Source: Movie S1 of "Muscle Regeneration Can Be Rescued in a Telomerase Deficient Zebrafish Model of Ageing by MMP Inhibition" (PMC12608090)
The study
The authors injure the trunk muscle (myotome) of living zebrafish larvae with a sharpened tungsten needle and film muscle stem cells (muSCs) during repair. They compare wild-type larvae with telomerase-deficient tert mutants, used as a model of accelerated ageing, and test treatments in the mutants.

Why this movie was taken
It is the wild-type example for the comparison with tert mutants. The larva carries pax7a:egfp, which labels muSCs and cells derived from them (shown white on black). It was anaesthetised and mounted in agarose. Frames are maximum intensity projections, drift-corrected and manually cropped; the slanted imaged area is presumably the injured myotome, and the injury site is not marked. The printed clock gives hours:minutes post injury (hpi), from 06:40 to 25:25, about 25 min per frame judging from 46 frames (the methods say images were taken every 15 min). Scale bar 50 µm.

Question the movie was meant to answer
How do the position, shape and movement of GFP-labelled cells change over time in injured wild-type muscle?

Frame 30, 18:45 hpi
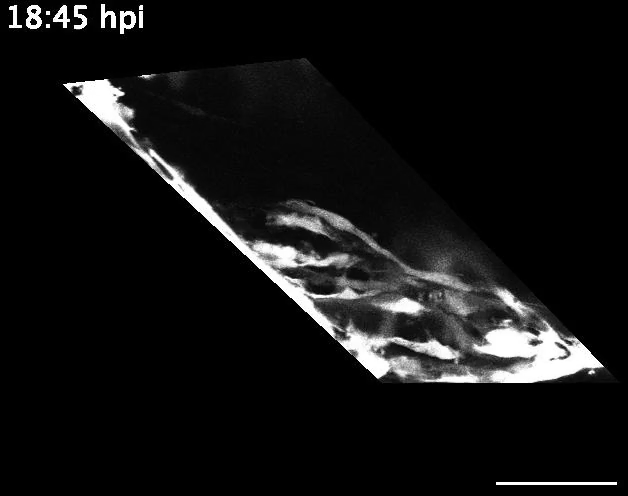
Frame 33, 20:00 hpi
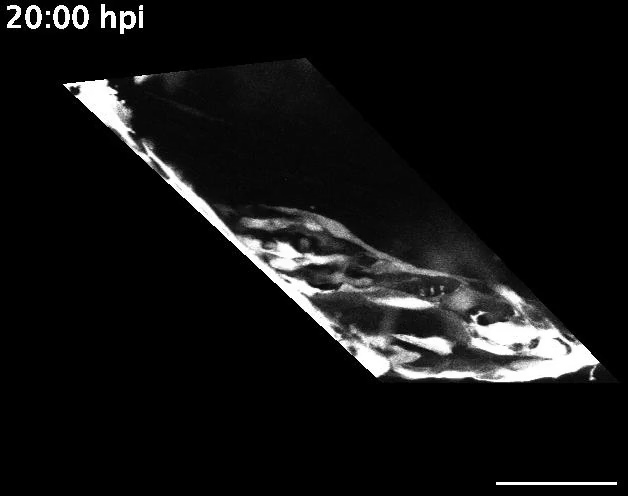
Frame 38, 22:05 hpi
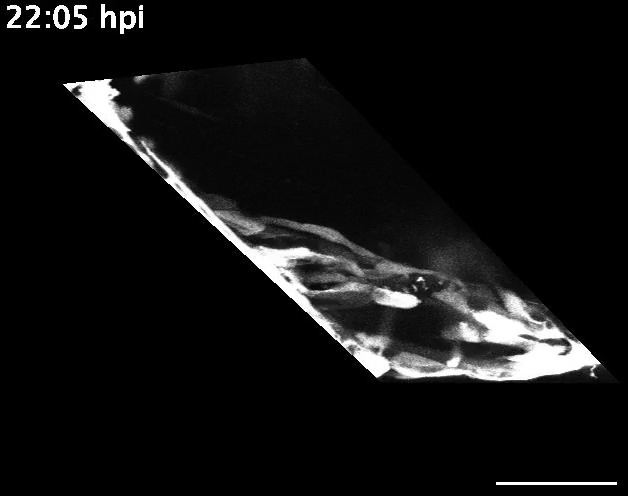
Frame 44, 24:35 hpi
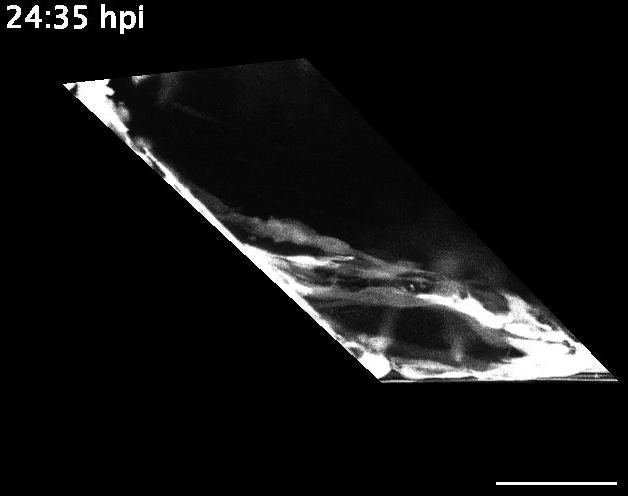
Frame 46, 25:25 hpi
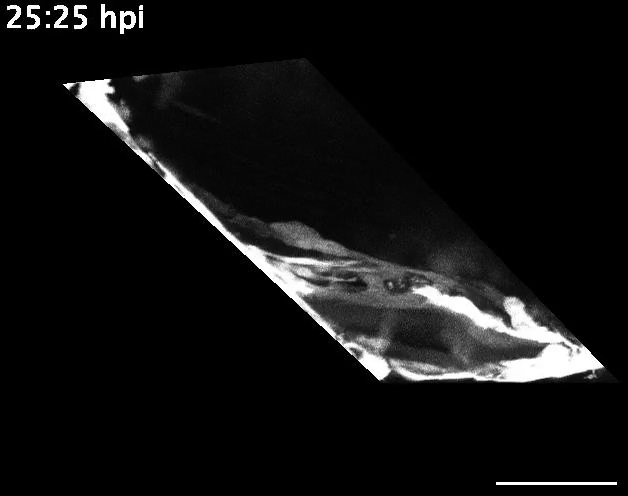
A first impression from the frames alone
A bright muSC vanishes within one interval as the adjacent dim band brightens evenly and stays brighter. Seen: at 22:55 a bright body sits at the end of a dim band. By 23:20 (my notes) and 23:45 the body is gone. The band is then broader and evenly grey over about 45 µm, and it remains so to 25:25. A thin, bright, straight process from the far-side cells ends where the body had been. Known: eGFP is stable, and myoblast fusion dilutes cytoplasmic label into the recipient. Inference: this may be one fusion event captured within 25 min at about 23 hpi. The main rival is withdrawal along the thin process, because the far-side cells gain area at the same time.

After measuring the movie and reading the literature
A repair cell probably merges into a fibre
About 23 hours after injury one bright muscle repair cell, which had sat in place for about six hours, lost its brightness between two frames and left a dim, joined-up strand, as expected if it had merged with a young muscle fibre, although this single case was not tested directly.

This concerns one event in one larva, and the decisive test, a signal balance in the original z-stack with a membrane or nuclear marker, cannot be run here. The crude balance in the movie came out against fusion: the dim band gained about a fifth of what the cell lost. Saturated maximum projections do not conserve signal, so this lowers confidence without settling the matter.

What is seen: a GFP-bright, spindle-shaped muscle stem-cell derivative sat along the wound's lower edge for about six hours. Between 22:55 and 23:20 after injury a body of 374 bright pixels (about 65 µm²) lost its brightness, yet its site did not go dark: it dropped from 231 to 106 and stayed at 96-113 to the end. The sharp border between cell and band vanished. Frame-wide measures were normal, so the disappearance is real.

The claim that the band brightens evenly and stays brighter needs trimming. It rose more at that step than in the seven preceding intervals (+11.4 against at most +7.3), but fell back in the next two and recovered later; its near part was no brighter in frames 42-43 than before; and it was graded, brightest at the old cell site.

Fusion with a neighbouring young fibre is the best single explanation, at about 60%: sudden dilution, a lost border, a lasting grey remnant, and a flat display sum in the far-side cluster (819 to 820 thousand). The mechanism is inferred. Withdrawal along the thin process that touched the cell (about 20%) is not excluded, because the cluster is saturated and a grey sheet lay beside the cell earlier. Flattening or movement in depth (about 15%) is also possible.

No clear repeat appeared: 0 of 3 other movies, one of them too coarse in time, and not every scan hit was inspected. A look-alike at frames 42-43 in this movie may have moved into the cluster.

In the parts read, the source paper treats fusion as nuclei per fibre at 96 hpi and uses this movie for migration tracking; Fig 3 shows no fusion mark. The biology is known: in PMC4920144, GFP filled the host fibre at once when dual-labelled cells fused. That paper very rarely saw pax7a:GFP cells fuse to existing fibres, but here neither pax7b expression nor the age of the recipient can be judged. What remains is a probable single example of a known event.

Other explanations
1. Withdrawal along the thin process into the far-side cluster; about 20%. For: the process touches the cell in frame 40, persists and thickens; gains line the process and the cluster edge in the 40-41 difference map; saturated cluster area rises by 185 px. Against: the display sum is flat, though saturation weakens this; the cell had hardly moved for about 6 h; the footprint stays at about 110, which needs an equally grey fibre underneath. A grey sheet did lie along the cell's upper left in frames 30-34, so this is not excluded.

2. Flattening, elongation or movement in depth without fusing; about 15%. For: projection and saturation hide thickness, and the graded band could be the cell itself spread out. Against: flat grey and loss of border within one interval. A z-stack would decide.

3. Death, reporter loss or bleaching; about 5%. Against: no fragments, neighbours stay bright, and reporter loss would not brighten a neighbour. No death marker exists in the movie.

4. Frame or focus artefact: rejected for the disappearance. A slight focus change may account for part of the wavering band brightness.

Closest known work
Nearest: PMC4920144 (opened by passages). Time-lapse of larval zebrafish wounds: pax7a:GFP;pax7b:RFP dual-labelled cells fuse to existing fibres, GFP immediately fills the host, and loss of small bright cells correlates with appearance of weakly labelled fibres. Same: event, tissue and optical signature. Different: fusion to pre-existing fibres was very rarely observed for pax7a:GFP cells; this movie has pax7a:egfp only, so a dual-expressing cell cannot be told apart; the recipient here was already dimly GFP-positive. Left as new: only a possible single example with a long wait beside an already labelled recipient.

PMC4548158 (opened by passages): pax7a:eGFP needle injuries; no GFP-positive striated fibres after small injuries, many after extensive ones; multinucleate clusters at 24 hpi taken as possible fusion. Different: fusion inferred, not filmed, in the passages read.

PMC10508982 (opened by passages): muSC migration in pax7a:GFP larvae at 25-min intervals, myonuclei per GFP-positive cell counted after 48 h. No single fusion event in the passages read.

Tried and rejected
Global artefacts (duplicate, splice, focus, saturation change): not seen at frames 40-41. Signal balance: the crude form came out against fusion (gain about a fifth of loss; net window loss 58,323 units) but is not decisive on saturated projections. Outline overlap: too similar between pairs to discriminate. Blind scan: finds the target but gives many false hits from shifts and blur; its neighbour score does not separate forward from reversed time, so only patch size is informative, and its printout for the macrophage-ablation movie was cut off. The frame 42-43 look-alike was not accepted. No WT versus tert claim. Six of ten literature searches were used, so the search is not exhaustive.

